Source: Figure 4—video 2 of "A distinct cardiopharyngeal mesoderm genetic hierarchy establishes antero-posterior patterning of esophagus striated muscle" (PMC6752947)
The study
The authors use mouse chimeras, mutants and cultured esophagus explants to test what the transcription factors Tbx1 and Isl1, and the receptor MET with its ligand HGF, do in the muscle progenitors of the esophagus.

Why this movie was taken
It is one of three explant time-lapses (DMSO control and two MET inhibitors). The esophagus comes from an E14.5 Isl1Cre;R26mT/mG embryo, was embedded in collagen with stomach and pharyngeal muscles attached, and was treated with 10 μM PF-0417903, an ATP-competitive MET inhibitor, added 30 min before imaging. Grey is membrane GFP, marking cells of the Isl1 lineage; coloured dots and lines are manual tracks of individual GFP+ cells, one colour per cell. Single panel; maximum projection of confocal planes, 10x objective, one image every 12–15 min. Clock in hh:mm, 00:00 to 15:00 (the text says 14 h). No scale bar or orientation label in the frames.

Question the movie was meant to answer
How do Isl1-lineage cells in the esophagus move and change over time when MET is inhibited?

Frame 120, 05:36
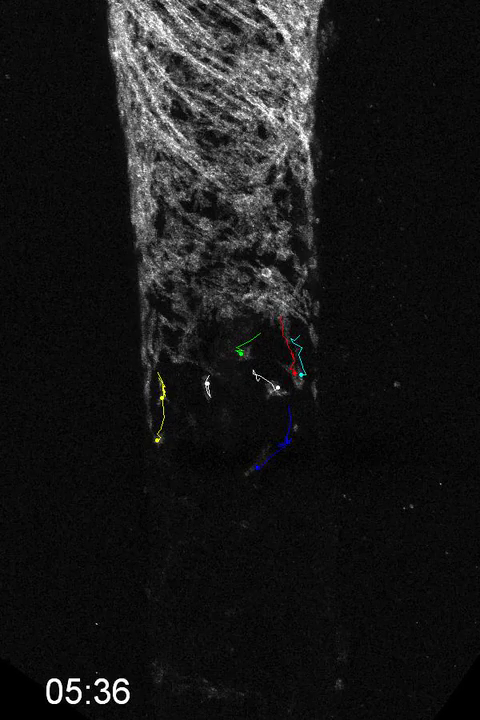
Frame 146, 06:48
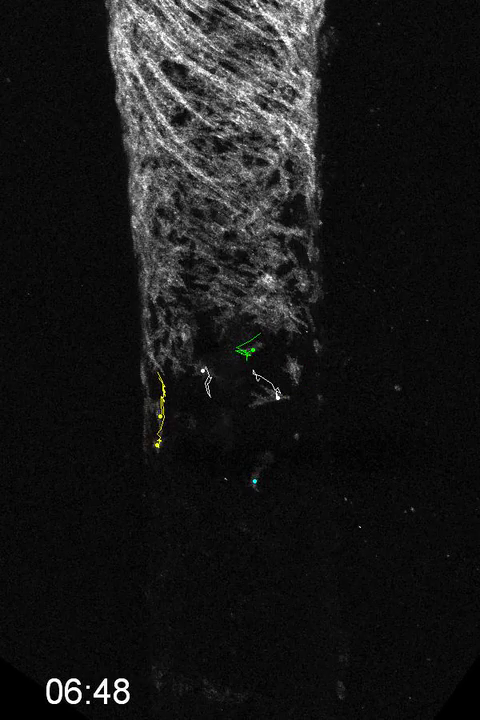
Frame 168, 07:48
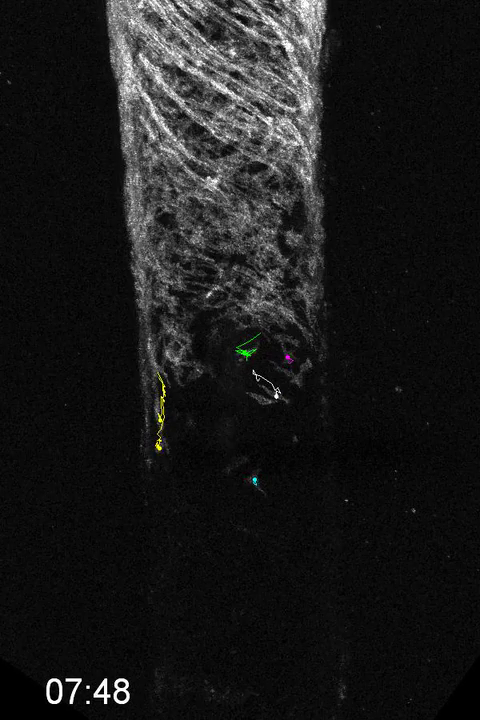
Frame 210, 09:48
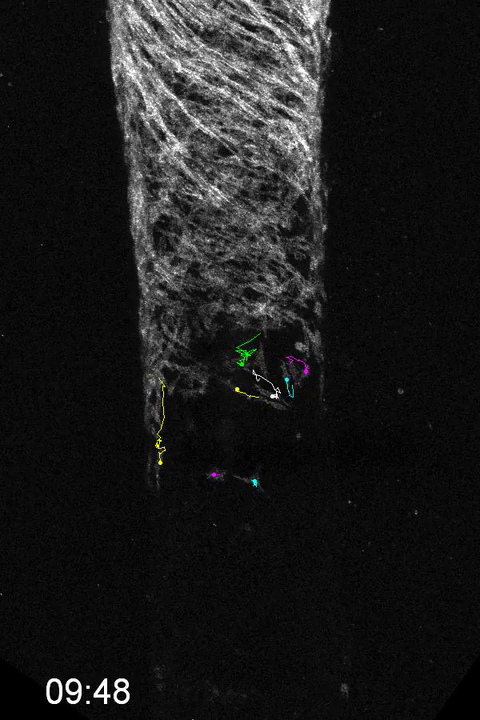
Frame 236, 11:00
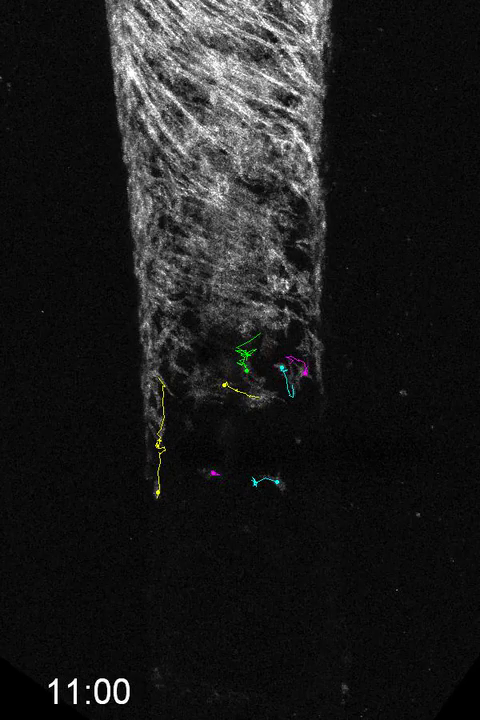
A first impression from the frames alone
Isolated scouts turn across the tube, matching the rows far behind them. Seen: cells ahead of the front increasingly lie across the tube. Examples are the sideways process beside the white-tracked cell from about 05:36, the thin body at 07:36–09:00, both presumed sisters from 11:00 to 15:00, and a transverse leading row from about 11:24. Behind the front, strands turn toward the same axis over the same hours. The isolated cells have no dense neighbours, so alignment by crowding cannot explain them well. Inference: a shared substrate cue, perhaps circular smooth muscle or its matrix, orients both. With MET inhibited, cells may read this transverse cue while lacking a drive along the tube, so motility becomes sideways rather than weak.

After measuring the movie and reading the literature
Leading esophagus muscle cells turn crosswise; controls too
In one mouse esophagus with MET blocked, the few muscle-lineage cells ahead of the advancing front go from mostly lengthwise to mostly crosswise over about 15 hours, but many leading cells in the one filmed untreated esophagus also lie crosswise, so the posture alone is not a sign of the drug.

The esophagus gains its striated muscle as Isl1-lineage progenitors move down the tube and leave fibres behind. Do the few cells ahead of the front turn across the tube when MET is blocked, and does that mean sideways motility?

The tests that would decide the cause, a smooth-muscle or matrix stain and more explants, cannot be run here. The tests that can be run go against the motility claim.

The change in posture is there as a population shift. In the PF-0417903 explant, isolated central cells go from mostly lengthwise (S -0.35 at 4-8 h) to crosswise (+0.49 after 11.5 h); by tracklet, from 1 of 6 crosswise to 4 of 4, from about three places. Nearly all late detections lie in or beyond a dim band that may hide lengthwise processes, but the leading row above it changes too, from -0.18 to +0.28. Single cells seen to turn are few: 1 of 12 linked PF tracklets, plus one far cell of two, followed by hand from 75 to 11 degrees between 7.4 and 9.8 h with no touching neighbour. In DMSO it was 1 of 6. Strands far behind stay near 30 degrees, so the match is loose. I found no evidence that the late cells are sisters.

The interpretation is not supported. In DMSO, 7 of 10 central tracklets from 4 to 11.5 h are crosswise, while that explant's moving cells advance faster than in PF. I did not show both in the same cell. Moving steps over the whole film are not more sideways in PF than in DMSO, and least so in MGCD. The paper finds velocity about halved: motility is weak. Two results lean the other way: after 10 h PF steps are +0.17 (20 steps, interval spanning zero), and DMSO scouts become less crosswise late, when advance is fastest.

The best reading, about 60%, is that crosswise is a common posture of these cells with or without MET signalling, reached late in this explant as cells slow. Early differentiation, reported under MET loss, may contribute. A circular cue in the wall is a guess: enteric neural crest cells do something similar, but a review describes distal circumferential fascicles as first parallel to the lumen after birth.

The paper's text and figures, as read, show the frames and speeds but no cell angles. What is left as new is a muscle-lineage cell turning alone ahead of its front, seen clearly once.

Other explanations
1. MET loss leaves a crosswise cue without a lengthwise drive, so motility is sideways rather than weak: about 12%. Against: moving-step order over the whole movie is S -0.16 [-0.33, 0.04] in PF, +0.06 [-0.13, 0.22] in DMSO, -0.32 [-0.50, -0.16] in MGCD, the opposite ranking; the paper measures velocity about halved (Fig. 4I), so motility is weak. For: PF after 10 h, S +0.17 [-0.14, 0.42] with net -3.8 px/h (20 steps, 5 tracks), while DMSO then is -0.15; late DMSO scouts less crosswise.
2. Early differentiation: slowed cells elongate along the future fibre axis; about 35% as a contributor, compatible with the best explanation. For: early fibres in inhibited explants, 66% against 33% Myogenin+ in mutants. No marker on the scouts.
3. Dim band or projection makes cells look crosswise: about 15% as main cause for the far cells. For: a check. Against: the zone above the band also becomes crosswise; one cell rotates smoothly.
4. Crowding: unlikely for the one isolated rotating cell; not excluded for the leading row and strands.
5. Guidance along the faint GFP+ network: possible near one MGCD cell, not seen for PF scouts; under 10%.

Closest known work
PMC8222382 (opened in passages), nearest: enteric neural crest cells in mouse gut from E14.5 go from isotropic, slightly lengthwise to circumferential, partly filmed in culture, as circular smooth muscle differentiates; collagen and beta1 integrin implicated. Same: cells colonising a gut tube become crosswise, similar age. Differs: neural crest aggregates after colonisation, gut below the esophagus, about 30 h, substrate examined. Left as new: a muscle-lineage cell turning alone, ahead of its front.
PMC4976477 (opened): review; elongated smooth muscle cells as proposed scaffold for striated fibres; but circumferential-layer fascicles distal to the transition zone are first parallel to the lumen (P0-P14), which weighs against assuming a circular cue. No filmed scouts.
PMC4668666 (opened): Pax7 and smooth-muscle fascicle reorientation; later stage.
PMC9514848 (opened): MET inhibitor lowers velocity and displacement of diaphragm progenitors and makes them rounder.
PMC10224984 (abstract opening only): skeleton-driven force orients myoblasts; different mechanism.

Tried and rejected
Margin cells excluded: lengthwise by projection. A y limit removed the distal GFP+ network; this moved early MGCD S from -0.10 to +0.22, so MGCD depends on that choice. More than 40 px ahead of the front, early DMSO is -0.20, probably network included. Single-frame angles at aspect ratio below about 2 scatter widely. Dot-recovered tracks contain stationary duplicates; only steps above 2 px used for direction. Automatic linking breaks cells and repeats some places, so tracklets are not exact cell counts. Not possible here: smooth-muscle or matrix stain, more explants, MET rescue.

